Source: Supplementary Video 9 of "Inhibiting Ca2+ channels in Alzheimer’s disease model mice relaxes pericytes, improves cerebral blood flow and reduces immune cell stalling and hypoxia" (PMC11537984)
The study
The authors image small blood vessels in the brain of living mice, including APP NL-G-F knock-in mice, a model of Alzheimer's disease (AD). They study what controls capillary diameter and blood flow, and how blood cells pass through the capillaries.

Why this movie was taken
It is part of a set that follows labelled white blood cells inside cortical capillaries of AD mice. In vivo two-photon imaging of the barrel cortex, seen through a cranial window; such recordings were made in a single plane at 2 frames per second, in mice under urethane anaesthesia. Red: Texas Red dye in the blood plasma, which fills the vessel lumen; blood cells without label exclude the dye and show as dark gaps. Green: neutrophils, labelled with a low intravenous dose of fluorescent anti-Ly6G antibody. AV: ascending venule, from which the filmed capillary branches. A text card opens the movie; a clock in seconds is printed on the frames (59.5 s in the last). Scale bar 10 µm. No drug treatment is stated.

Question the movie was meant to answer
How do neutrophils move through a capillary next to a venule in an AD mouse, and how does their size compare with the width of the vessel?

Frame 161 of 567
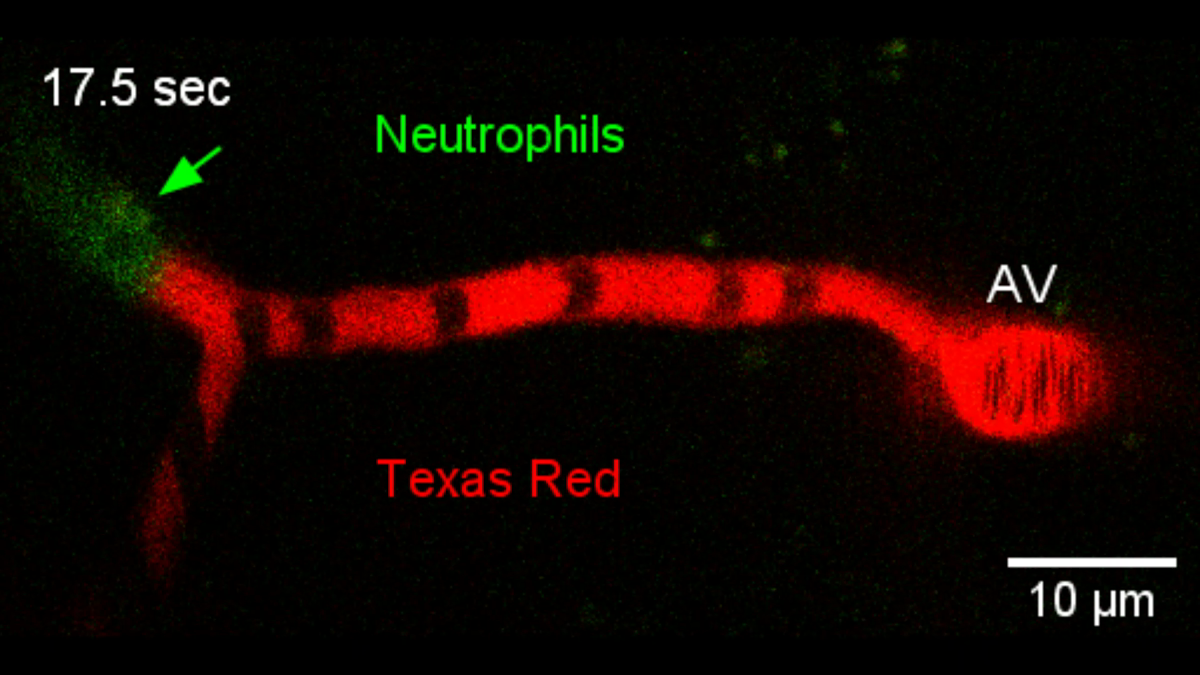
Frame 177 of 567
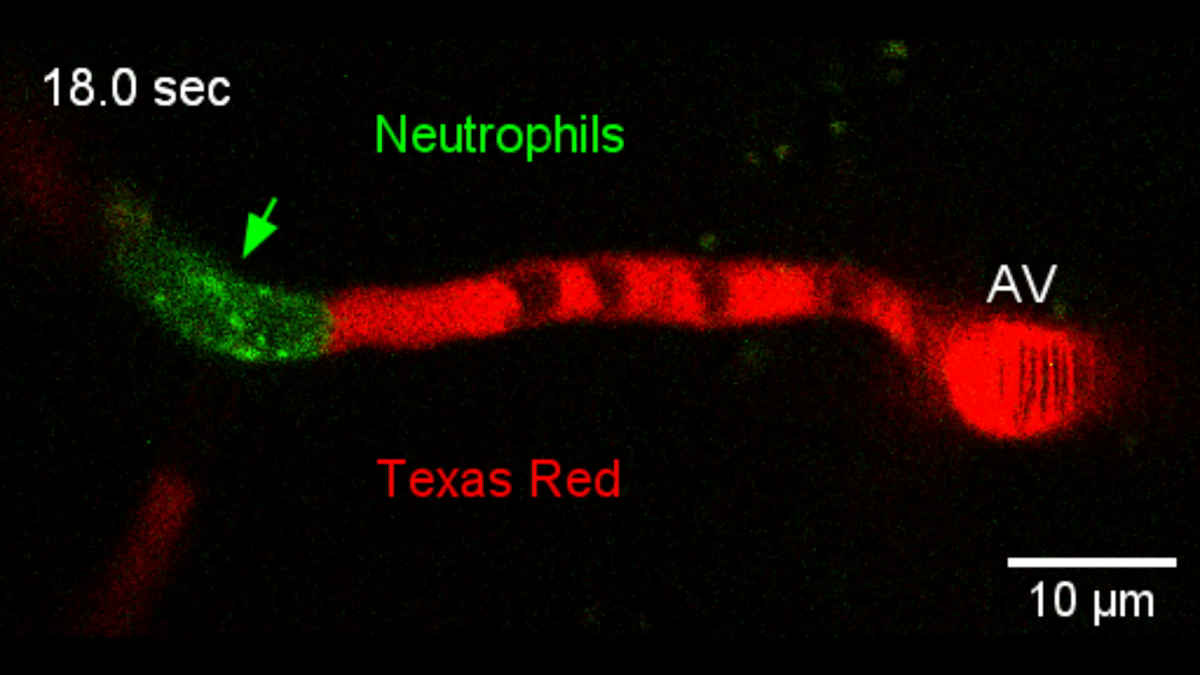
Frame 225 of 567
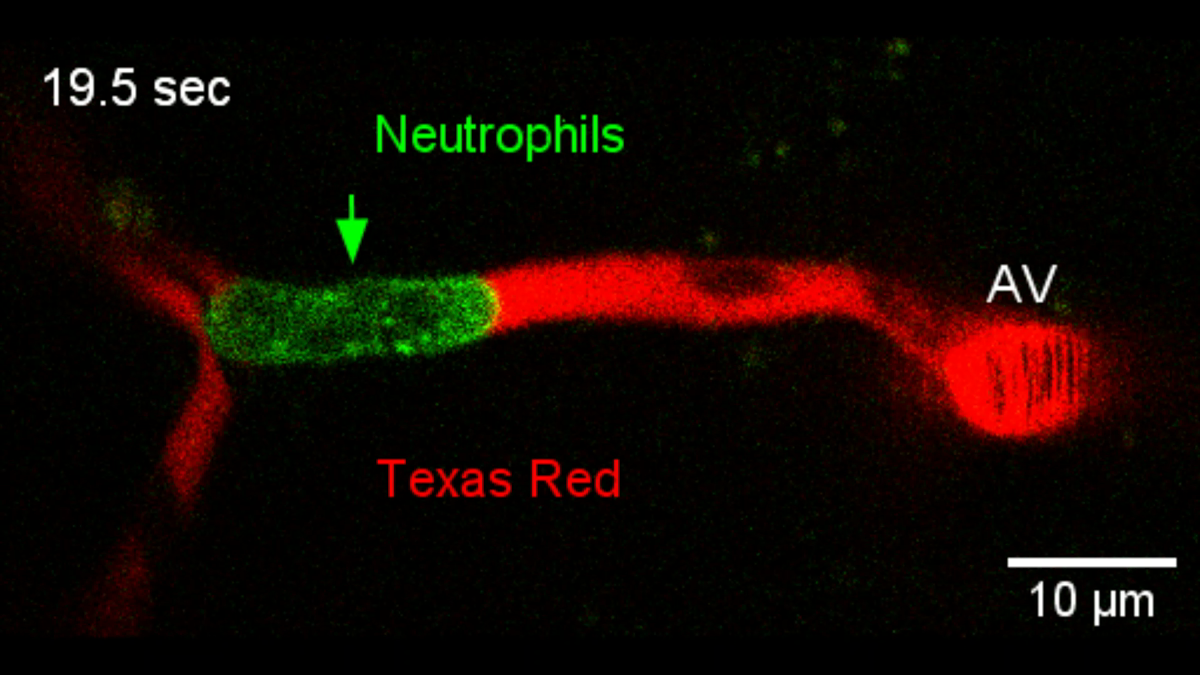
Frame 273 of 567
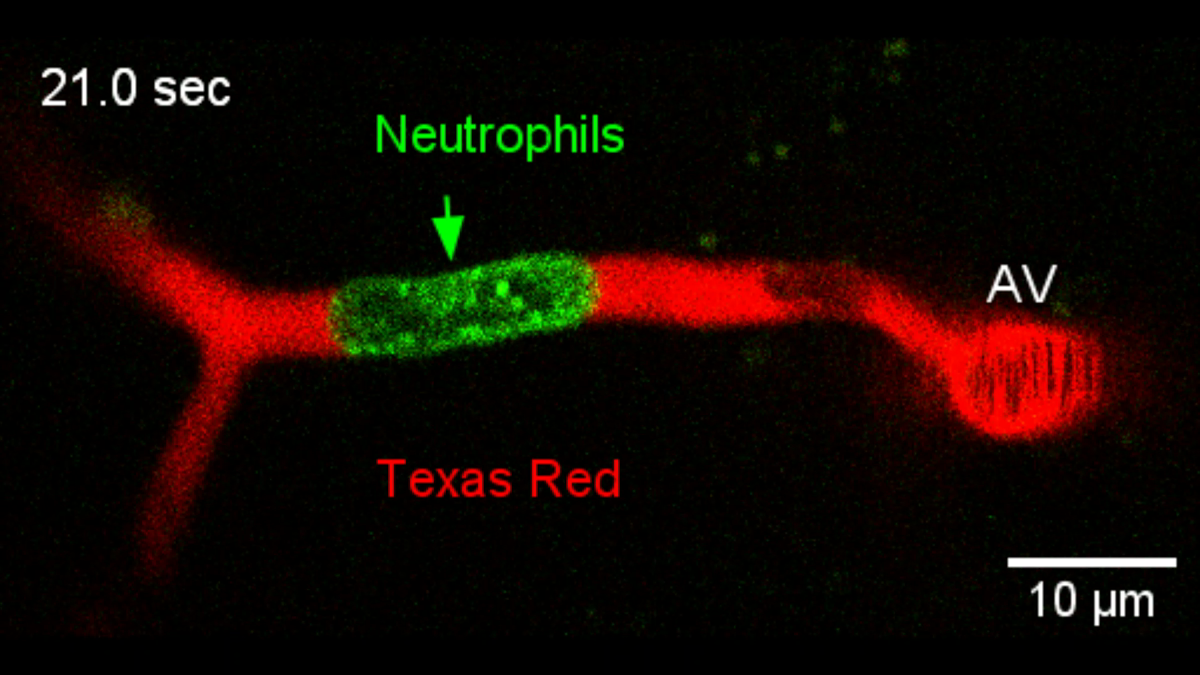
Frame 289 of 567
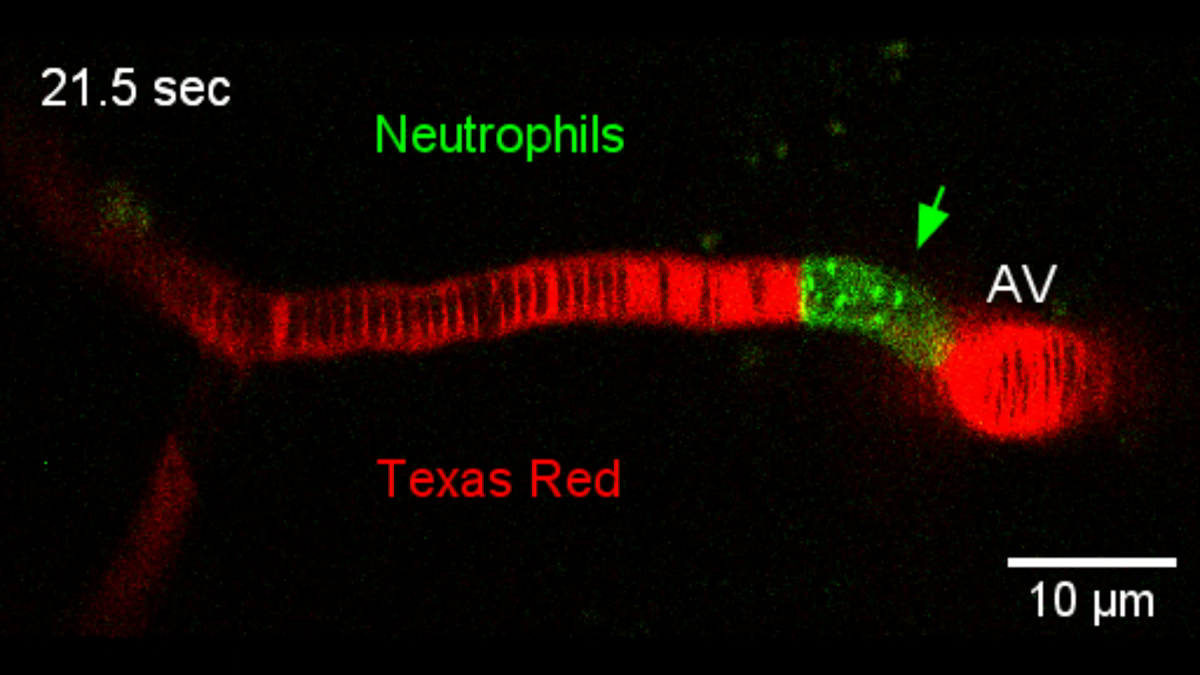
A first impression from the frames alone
All three neutrophils are first caught at the same spot, next to a persistent autofluorescent-looking patch. Seen: the neutrophil front at 17.5, 43.0 and 52.0 s lies within about 1–2 µm of the same place, and the third cell stays there until 53.0 s. The patch is present in nearly every image. Inference: at 20–50 µm/s a cell would cover 10–25 µm between images, so repeated capture here suggests a common holding point. The patch could be a lipofuscin-laden pericyte or perivascular cell at a narrow or stiff spot, or a site of wall adhesion. The main resistance may then lie here and not in the filmed capillary. The branch tilts out of focus here, so the visible front may partly reflect where cells come into focus.

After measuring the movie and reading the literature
One of three neutrophils clearly paused upstream
Three neutrophils were photographed at nearly the same place just before a capillary fork, but only one of the three was seen to pause there, and nothing shows that the glowing patch beside the vessel holds cells up.

The tests that would identify a holding site (pericyte label, an in-focus stack, the patch's spectrum) cannot be run on this movie. The dwell test succeeds in one of three cells, and the test for narrowing at the patch came out against it.

Seen. Three neutrophils pass through one branch of one vessel. In the first clear view of each, the leading edge lies about 4, 6.5 and 5.5 µm before the fork. A stationary patch, present in both colours, sits about 9 µm before the fork just beside the vessel, so it flanks the cell bodies and the fronts lie 2-5 µm past it. The third cell creeps about 2 µm from 52.0 to 53.0 s, then moves off at about 25 µm/s. It was not first caught here: half a second earlier it shows at the image edge, about 14-16 µm before the fork (z above 8). The first cell averages 21 µm/s away from the spot and stalls later, inside the filmed capillary; the second averages 48 µm/s. Pauses shorter than the sampling could be hidden in these two. Three random positions would agree this well in 2-13% of trials, and the spot was chosen afterwards.

Width. In plasma-filled images the lumen looks widest beside the patch (3.7-4.0 µm) and narrower where the fronts lie (2.7-3.0 µm). The second value favours a tight stretch downstream of the patch; defocus and the patch's own glow could produce the same gradient.

Untested. Cause and mechanism. With a cell upstream or inside, downstream flow is mostly slow (6-15 red-cell stripes per image against 30-36), except that the 43.0 s image still shows 31 stripes. That cells plug the whole branch is inference. Adhesion and pericyte contraction were not tested. In Video 7 a similar patch lies beside a vessel with red-cell shadows, so a patch alone does not mark a block.

Source. Fig. 5f marks neutrophils only in the filmed capillary and leaves out the 52-53 s hold. Its diameter trace dips while cells are upstream; I find a smaller narrowing, but also in slow images without a labelled cell. Extended Data Fig. 7h places 52% of stalled neutrophils within 10 µm of a pericyte soma. PMC10495839 reports that the same capillaries stall repeatedly. What remains new is one short upstream pause.

Verdict: a real near-coincidence in three cells and one genuine pause; a shared trap at the patch is not supported, and a tight stretch just beyond it remains possible.

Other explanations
1. A shared tight stretch just DOWNSTREAM of the patch, where each cell first plugs (about 25%). For: the clustering, cell 3's stop, a measured width of 2.7-3.0 µm at the fronts against 3.1-3.4 µm at 11-12 µm before the fork in frames 246 and 463, the abrupt loss of fast flow. Against: no dwell seen in 2 of 3; the width gradient follows the focus gradient; no pericyte label.
2. Wall adhesion at the patch (about 5%). For: cell 3 creeps at 2-3 µm/s. Against: 1 of 3 cells; its front lies 3-5 µm past the patch and keeps moving; no tether visible. Adhesion was not tested.
3. Focus artefact (about 5%). For: mean red falls from about 140 near the fork to about 26 at x = 60-90 px. Against: green reaches the left edge with a cell present, and cell 3 is detected 14-16 µm before the fork.
4. Patch identity is untested: lipofuscin-like material in a perivascular macrophage, microglia or pericyte is plausible. In Video 7 a similar patch lies beside a vessel with red-cell shadows.

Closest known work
Nearest, opened: PMC11537984 (source). Same - oversized neutrophils stall in venule-side capillaries, about half within 10 µm of a pericyte soma (Extended Data Fig. 7h). Differs - no upstream holding site shared by successive cells.
PMC10495839 (opened): same - a subset of capillaries stalls repeatedly rather than at random, neutrophil adhesion suggested; differs - whole capillaries, unlabelled cells.
PMC8962364 and PMC9057602: search abstracts only; pericyte loss or constriction and stalling in other models.
PMC6508667 (Cruz Hernandez 2019): could not be opened; known only by title.
Searches on autofluorescent perivascular cells and neutrophil slowing at forks gave no match.
Left as new: one upstream pause of about 1-1.5 s in one cell, outside the paper's marked neutrophil interval.

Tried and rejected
- My first draft said no narrowing was visible. A dedicated measurement corrects this: widest at the patch, mildly narrower at the fronts, confounded by focus and patch glow.
- My first draft treated the fast departures of cells 1 and 2 as showing no pause; they are averages over 0.5 s and leave sub-second pauses open.
- Focus-only explanation: unlikely as the main cause.
- Repeated frames as false dwell: slow-motion copies are repeats, but 52.0, 52.5 and 53.0 s are distinct images.
- Threshold dependence: checked. The 463 front is threshold-sensitive because weak; its presence rests on z = 9.6 and 8.9.
- The automatic front for frame 502 in a check (+39.9 µm) is a stray; checks used.
- Scan direction is inferred, not verified.

